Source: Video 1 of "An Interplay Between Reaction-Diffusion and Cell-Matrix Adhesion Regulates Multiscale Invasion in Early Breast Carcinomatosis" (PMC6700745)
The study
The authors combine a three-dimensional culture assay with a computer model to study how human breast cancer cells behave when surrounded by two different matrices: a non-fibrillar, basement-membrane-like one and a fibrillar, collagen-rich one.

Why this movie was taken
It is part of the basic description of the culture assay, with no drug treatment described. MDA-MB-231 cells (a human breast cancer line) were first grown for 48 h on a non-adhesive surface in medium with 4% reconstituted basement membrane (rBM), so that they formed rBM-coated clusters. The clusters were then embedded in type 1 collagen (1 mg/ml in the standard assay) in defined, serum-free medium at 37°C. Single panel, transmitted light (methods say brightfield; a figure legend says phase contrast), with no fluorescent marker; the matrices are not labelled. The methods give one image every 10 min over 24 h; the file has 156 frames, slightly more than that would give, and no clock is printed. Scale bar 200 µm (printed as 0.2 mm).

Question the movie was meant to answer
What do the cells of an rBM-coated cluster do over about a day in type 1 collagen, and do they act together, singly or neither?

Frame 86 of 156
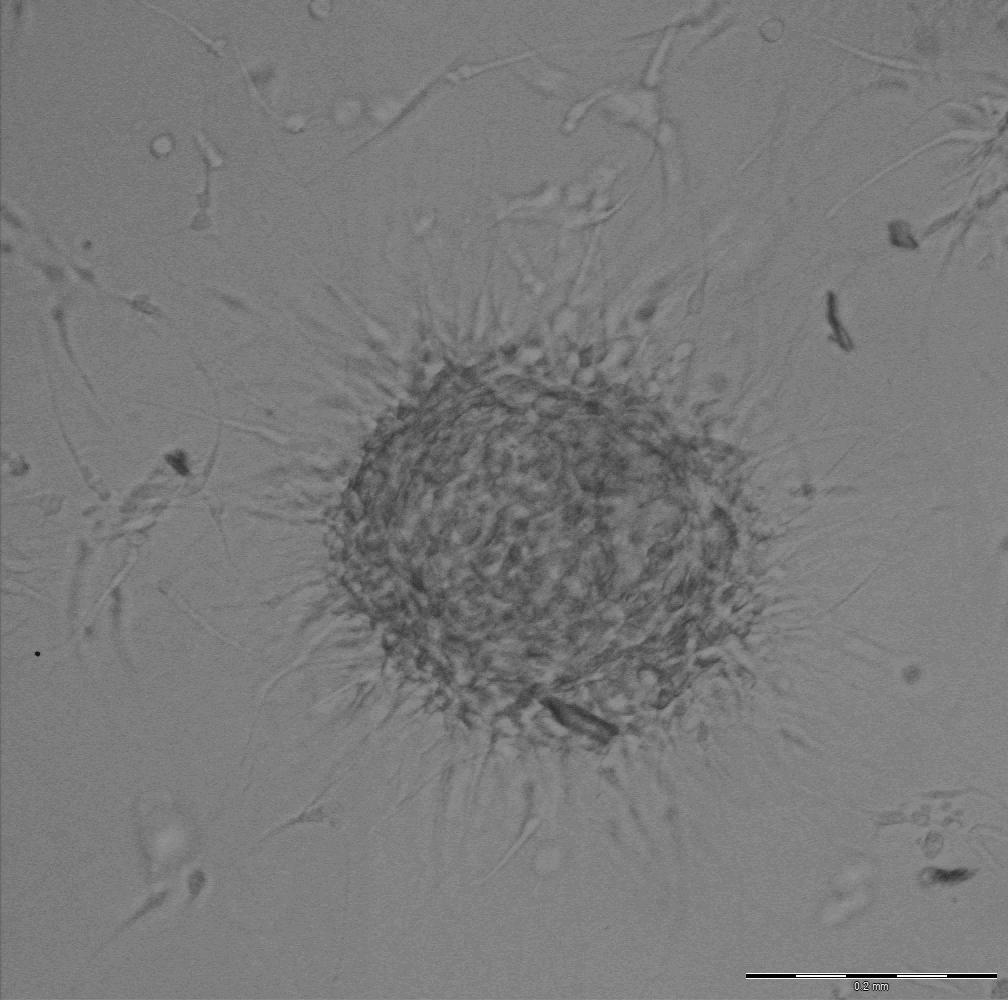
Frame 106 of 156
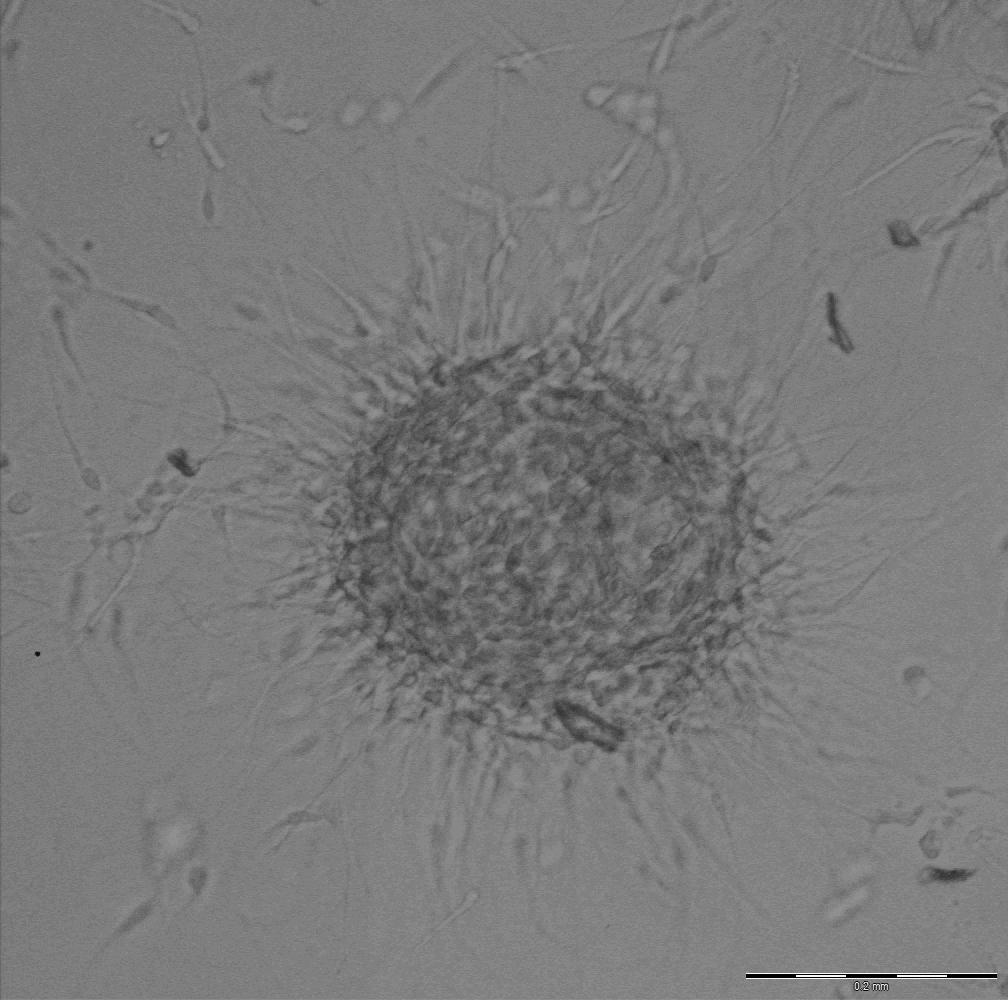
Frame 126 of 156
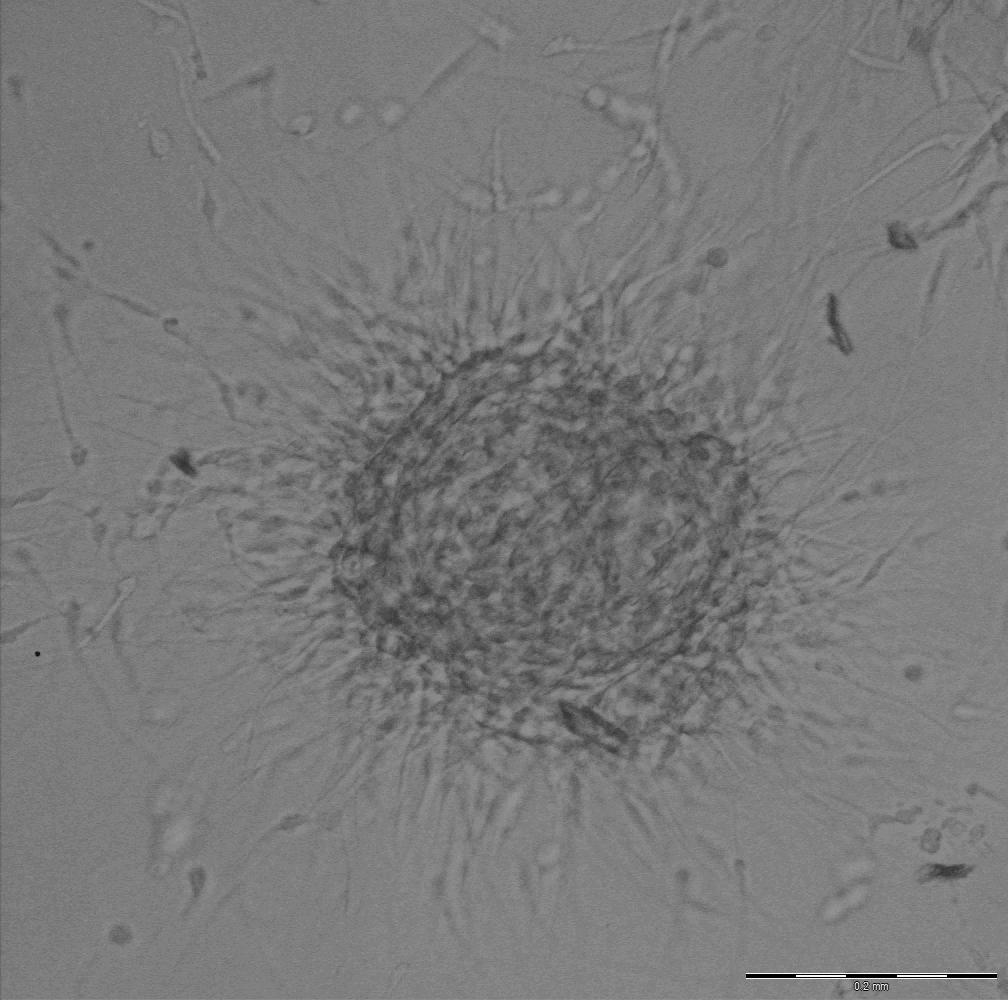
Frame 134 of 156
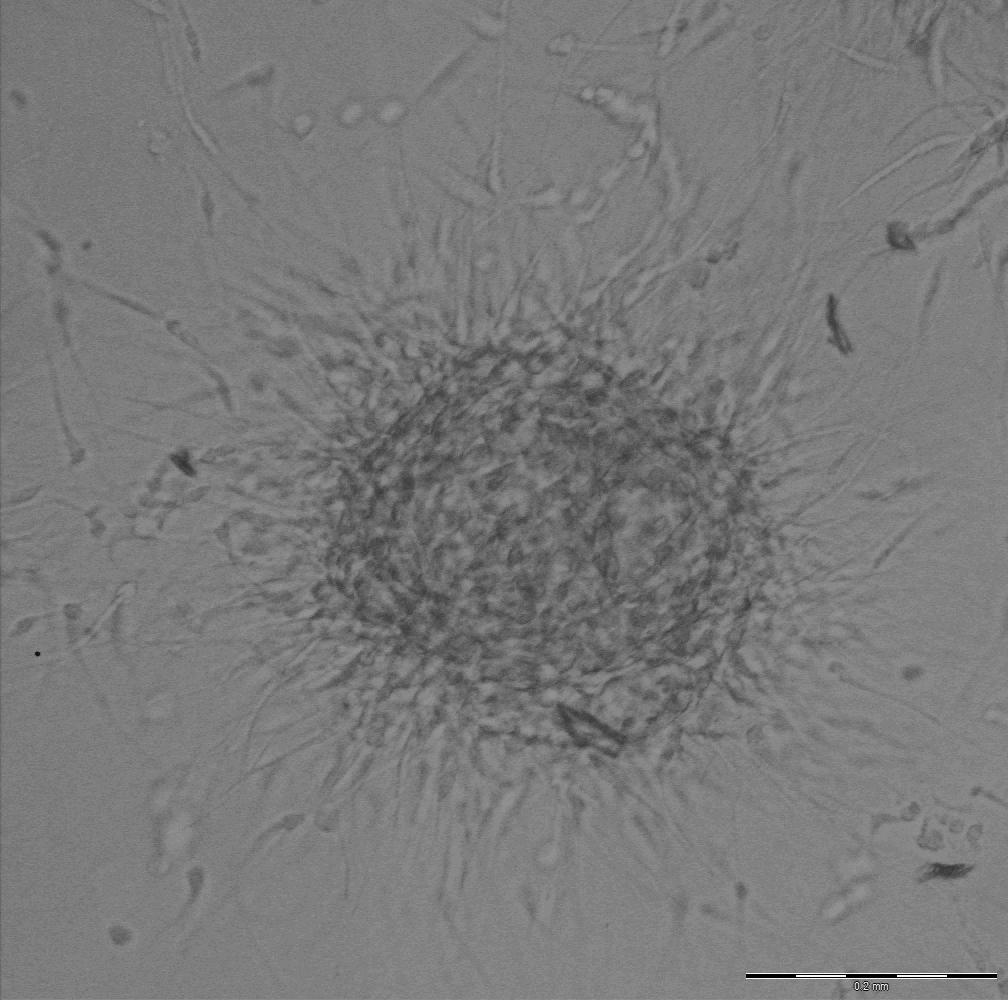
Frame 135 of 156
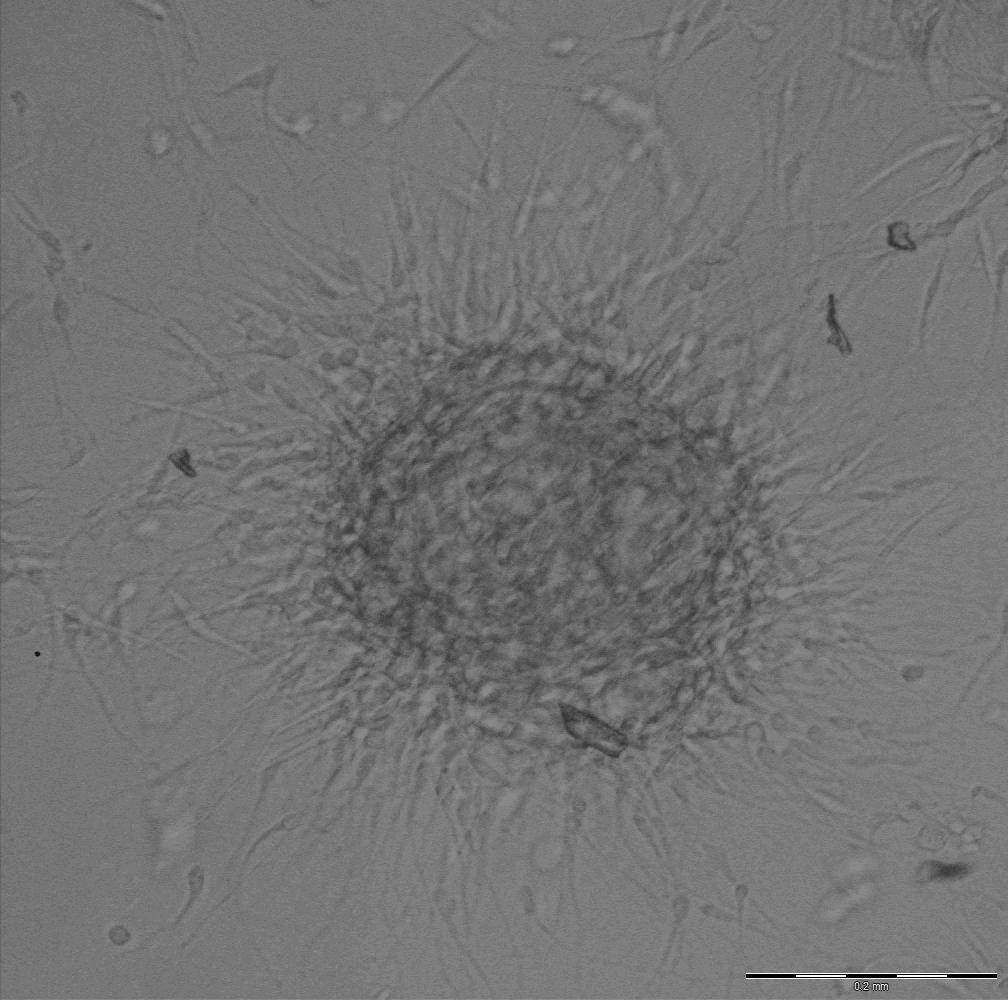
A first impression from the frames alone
Cells aligned along the margin persist just inside a fringe of cells aligned outward. Seen: elongated bodies form curved bands parallel to the margin at the lower right (about frames 76-98), on the top (about 106-116) and at the upper left (about 125-134). Immediately outside them, bodies and processes point outward. The bands break and re-form instead of simply dissolving. Inference: cells may have two states, a tangential one in a retained shell (rBM remnant, circumferential tension or crowding) and a radial one after gripping collagen, so that exit needs a turn of roughly 90 degrees at particular gaps. This could help explain both the slow exit of bodies and the persistent core. Alternative: the bands are the curved edge of a sphere seen in projection.

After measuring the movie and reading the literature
Cells wrap the ball inside an outward fringe
In one filmed ball of breast cancer cells invading collagen, the outer layer of the ball stays lined up along its surface while the cells just outside point outward, an arrangement whose two halves are each already known in other cell balls.

What cannot be tested comes first. There is one cluster in one movie, without depth, labelled matrix or perturbation, so neither the cause of the alignment nor a role in cell exit can be established. I looked for cells turning from along the margin to outward in three close-view series and followed none.

The arrangement itself is there. In 44 of 44 sampled frames from 26 on, texture inside the margin runs parallel to it and texture outside runs perpendicular. In frame 86 the parallel zone spans about 15-60 µm inside the margin. Turning the reference direction by 45 degrees removes the signal. Isotropic texture gives none, and a simulated ball of randomly oriented rods gives it only at the rim, while a simulated surface-parallel shell reproduces it at depth. Sphere-edge projection alone is therefore unlikely, although the simulated optics were simple. The layer is uneven: 660 of 704 sector-frames are tangential, but all sectors at once in only 19 of 44 frames.

Two details need correcting. The layer is present at frame 26, not from 76, and weakens slowly (0.20 to 0.13) as the fringe grows. Breaking and re-forming is seen at one of the three named places, the lower right, and there it follows local sharpness (0.57), so focus or contrast may be responsible. A sharp cord along the upper-left margin is seen in frames 124-128. The cluster does not rotate.

The interpretation is partly supported: two zones are seen. That they are two states of the same cells, that a retained matrix holds the inner one, and that cells leave at gaps are untested. Laminin is at the cluster surface before invasion.

The source paper does not report or measure orientation inside the margin. One actin projection, Figure 5Ai, has a brighter, apparently curved rim inside the radial fringe that fits, but it is unmarked; Figures 2-4 and S7 do not mark such a layer.

Each half is known. Free spheroids have elongated nuclei parallel to the surface, though agarose confinement alters this, and a circumferential tensile skin. Fibrosarcoma spheroids in collagen align radially at the periphery, more so with time. The simplest reading is an ordinary outer layer that survives while collagen-gripping cells form the fringe. What remains new is seeing both together through invasion in one rBM-coated cluster; eight title-and-abstract searches did not find this, which cannot exclude it. Three-dimensional nuclei with laminin through time, uncoated clusters and myosin inhibition would decide.

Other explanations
1) Sphere edge in projection only (about 12%): an isotropic simulated sphere gives signal only from about 10 px inside the rim outward, the data reach about 78 px. The optics were simplified, and the peak at the rim in frames 2-13 (+0.36 to +0.47) is probably outline. 2) Retained laminin shell holding cells tangential with exit at gaps (about 10% as main cause): laminin is at the surface before invasion (Figure S3), but is unlabelled in the movie and no gap can be measured. 3) A 90 degree turn by each exiting cell: 0 turns followed in 3 close-view series; cells cannot be resolved well enough to exclude it. 4) Whole-cluster rotation: none found; local back-and-forth motion along the margin is not excluded. 5) Focus or contrast: does not explain the all-round sign change (detrended correlation 0.14, p = 0.38) but may well explain the lower-right breaking and re-forming (0.57); about 5% for the whole pattern.

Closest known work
PMC5993719 (opened), nearest: 3D light-sheet of spheroids; elongated nuclei parallel to the surface within 100 µm, median angle 77 degrees from the normal, altered under agarose confinement. Same tangential layer; no collagen invasion. PMC4791242 (opened), nearest for the outer half: HT1080 spheroids in collagen, peripheral cells elongated and radially aligned, more so with time; in the passages read, no tangential layer just inside. PMC6329783 (opened): circumferential tensile, actin-rich skin in fibroblast spheroids. PMC8394122 (opened): MCF10A acini, stress fibres parallel to the contact plane before basement-membrane invasion; different geometry. PMC13768457 (opened): MDA-MB-231 core with radial protrusions; no tangential layer in passages read. PMC10350096 (opened): no match for orientation terms. PMC8887745 (abstract only): collagen fibre direction biases invasion. Left as new: the two zones side by side through about a day in one rBM-coated cluster.

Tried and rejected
Edge-gradient artefact (isotropic texture null; 45 degree reference control); projection of random cells (simulation); whole-cluster rotation; limitation to frames 76-134; focus as cause of the all-round pattern, though not rejected for the lower-right changes; following single cells through a turn (0 in 3 series, not resolvable). A check (dense flow) returned nothing and was replaced by checks.

